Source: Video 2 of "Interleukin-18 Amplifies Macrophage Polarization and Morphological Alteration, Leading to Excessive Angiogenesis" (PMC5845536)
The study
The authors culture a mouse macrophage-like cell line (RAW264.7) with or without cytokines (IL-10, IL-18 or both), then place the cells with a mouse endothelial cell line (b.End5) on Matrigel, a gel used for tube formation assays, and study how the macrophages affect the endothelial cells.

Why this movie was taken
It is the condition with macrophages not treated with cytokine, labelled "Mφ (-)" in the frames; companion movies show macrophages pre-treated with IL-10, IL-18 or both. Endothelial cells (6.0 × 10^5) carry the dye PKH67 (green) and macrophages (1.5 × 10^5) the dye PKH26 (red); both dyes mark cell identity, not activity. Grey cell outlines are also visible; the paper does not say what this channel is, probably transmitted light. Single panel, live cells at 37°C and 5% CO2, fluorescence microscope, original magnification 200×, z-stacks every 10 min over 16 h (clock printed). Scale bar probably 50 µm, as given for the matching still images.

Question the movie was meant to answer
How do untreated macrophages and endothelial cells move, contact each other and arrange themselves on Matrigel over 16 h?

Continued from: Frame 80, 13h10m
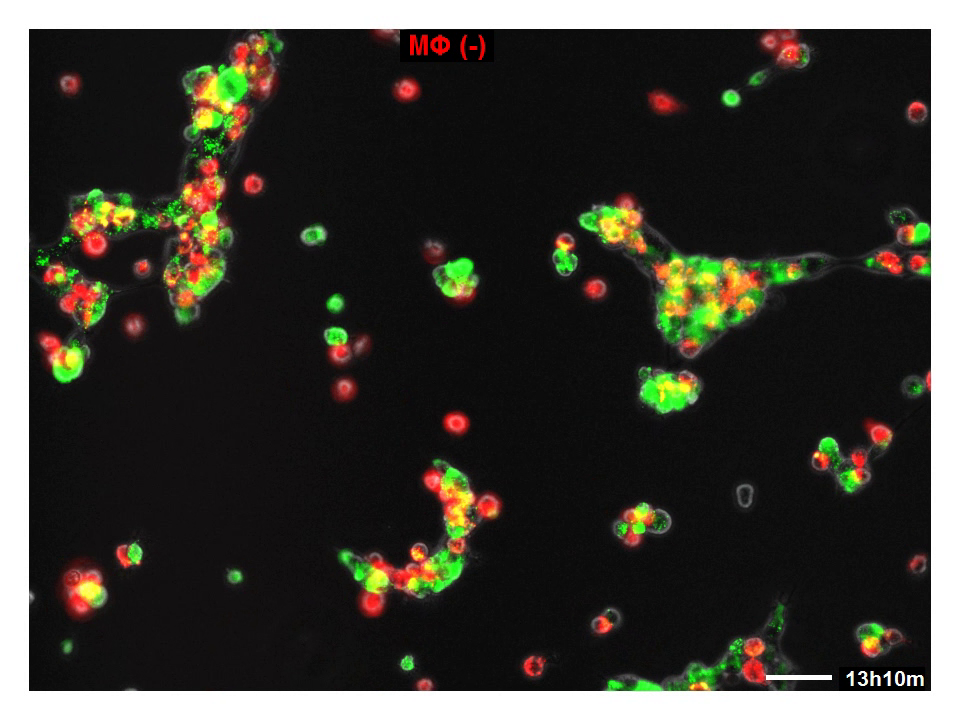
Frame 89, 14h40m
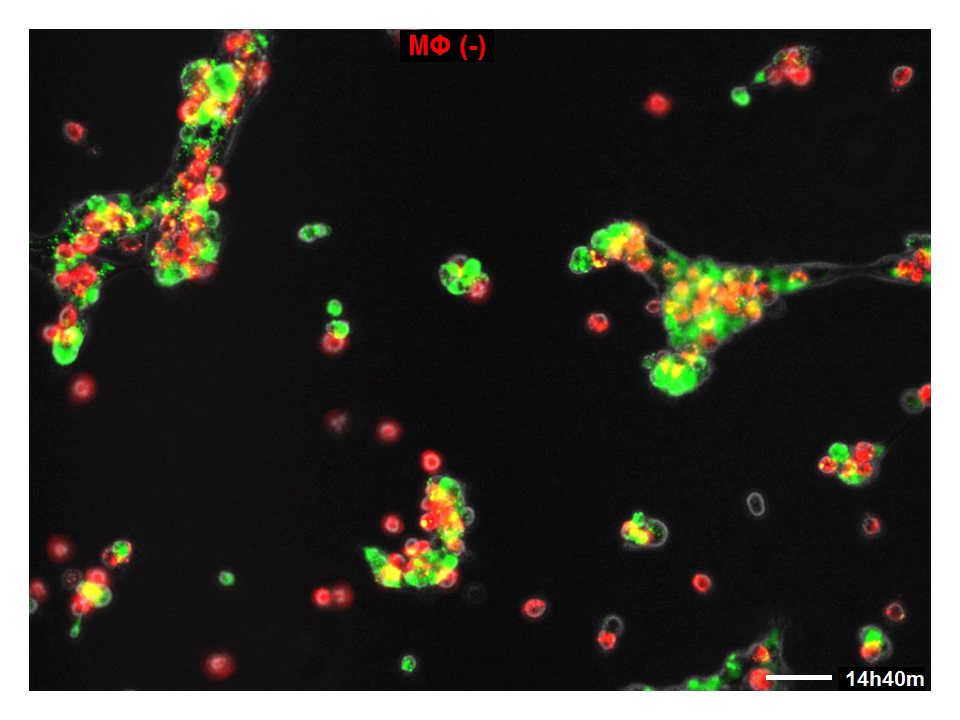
Endothelial contraction now merges neighbouring aggregates instead of sending out new processes. The rounded cluster below the upper-right hub reaches the hub's lower tip between 13h40m and 14h00m and is pressed against it by 14h40m. The thin strand that has joined them for hours is visible until about 13h30m, so the contact completes a long pull along an old link, probably helped by tension in the shared gel, with cell adhesion then holding them. Macrophages lie on both facing surfaces at first contact and could add adhesion there, but the strand came before them. A small PKH67 group likewise joins the hub's upper-left arm by about 14h10m, with a macrophage attached to it that touches the arm first; it could bridge them or simply be caught there.

The upper-left loop shrinks as its sides and dangling end draw in, and the bottom chain folds into a shorter, thicker arc. The hub's right arm remains connected, perhaps because it is anchored at both ends.

Macrophages stay both embedded and solitary. One leaves a small mixed cluster on the lower right by 14h00m without that cluster falling apart, so it was not essential to its cohesion.

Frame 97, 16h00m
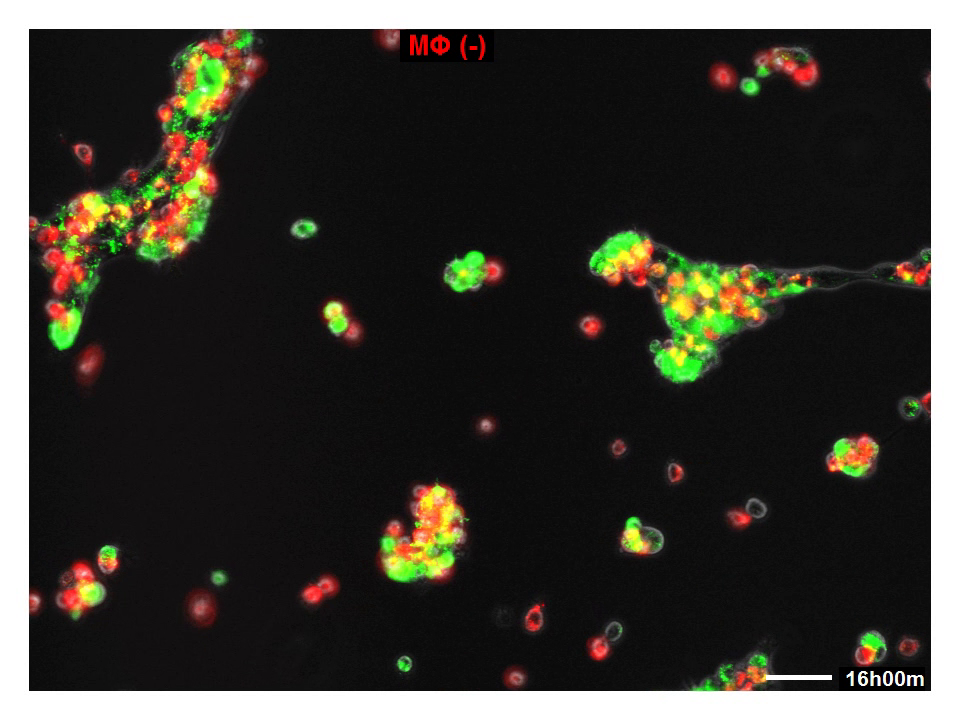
The endothelial cells end the 16 h by tightening what they have built into a few thick, mixed masses. In the upper left, the sideways bridge and the cord's free lower end draw together, and the loop's gap narrows into a broad, punctate PKH67 strip with macrophages embedded. The bottom arc folds into a compact U by about 15h50m, the lower-left cluster loses its short PKH67 process, and the cord at the lower edge shortens. The cluster below the upper-right hub and the group on its upper-left arm are now smoothly incorporated, probably as adhesion and cortical tension round off the joined surfaces. The hub's long right arm persists, consistent with anchorage at both ends.

Macrophages keep crawling: one near the upper-left cord trails a tail, then shortens. Around a small PKH67 pair, dual-dye signal appears at 14h50m, clears by 15h10m and returns by 15h50m as macrophages shift, again favouring overlap. So in this movie untreated macrophages mix into cords, yet many stay solitary, and the network ends sparse; whether they cause its contraction cannot be told without an endothelial-only control.

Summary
Endothelial cells build this network by spreading, bridging gaps and pulling, while macrophages crawl among them and join in part. At 0h00m both types are round and scattered. By 2h00m macrophages have moved into mixed clusters, and a first thin endothelial link has formed. The first mixed cord assembles around 2h30m to 3h20m, and a branched hub by 4h40m. Until about 10h40m, thin endothelial processes cross gaps and many shorten or fill out into cords, as above the hub by 8h10m. Contraction then outweighs new linking: by 11h50m nodes thicken and arms shorten. One long thin link breaks about 12h00m, while another draws a cluster into the hub by about 14h00m. By 16h00m a few thick mixed masses remain, with one long arm, small clusters and solitary cells; dye-labelled cells then cover about 11% of the field, against about 15% at the start.

In endothelial cells alone, actomyosin forces pull in matrix as networks form on Matrigel, and blocking myosin prevents networks on synthetic fibres (PMC6327038). Here tension in cells and gel probably explains both the straightening of cords and their later collapse, but neither force nor gel was imaged. Reduced cell survival or weakening adhesion could also contribute.

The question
The movie answers this partly. It shows movement and arrangement clearly: macrophages roam early and make contacts that may last or break, while endothelial cells extend the links. Scattered cells (0h00m) become mixed cords (4h40m to 8h10m), then thick aggregates with macrophages among the endothelial cells (11h50m to 16h00m). Some macrophages stay outside, so contact does not guarantee incorporation. Contacts inside dense masses are hard to resolve because cells overlap.

The movie does not show whether macrophages help, hinder or merely accompany the network. In the companion movies, one field each, the field with IL-10-treated macrophages keeps long continuous cords and about the same cell cover at 16 h, while those with IL-18 or both cytokines also condense. The condensation is therefore not special to untreated macrophages, but endothelial cells alone and replicate fields are needed.

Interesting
1. Endothelial processes precede macrophage gathering at several links (3h10m, 7h10m, 12h20m), and macrophages may use them as adhesive tracks. The order is not universal: at two gaps a macrophage is there just before a process appears (8h30m to 9h00m). Confidence is moderate, since weakly labelled cells are ambiguous. Genetic labels, tracking and macrophage addition after cords form would test this.

2. Thin strands have different fates. The one below the hub is visible from about 7h40m, shortens and ends in fusion by about 14h00m; the long one on the right parts about 12h00m; free ends simply retract, and the hub's right arm persists to 16h00m. Anchorage and tension could decide which links survive. The pattern is clear but the cause uncertain, partly because the arm leaves the field. Beads in the gel, laser cutting and myosin inhibition would test it.

3. Several dual-dye signals vanish within about ten minutes as cells separate, favouring overlap over engulfment there. One round cell carries both dyes at the start, loses and regains the second dye, and is PKH67-only from 9h10m. Persistent signal inside late masses could still include uptake or dye transfer. I am fairly confident about the separable pairs only. Confocal stacks with genetic labels and a pH-sensitive engulfment reporter would distinguish these.

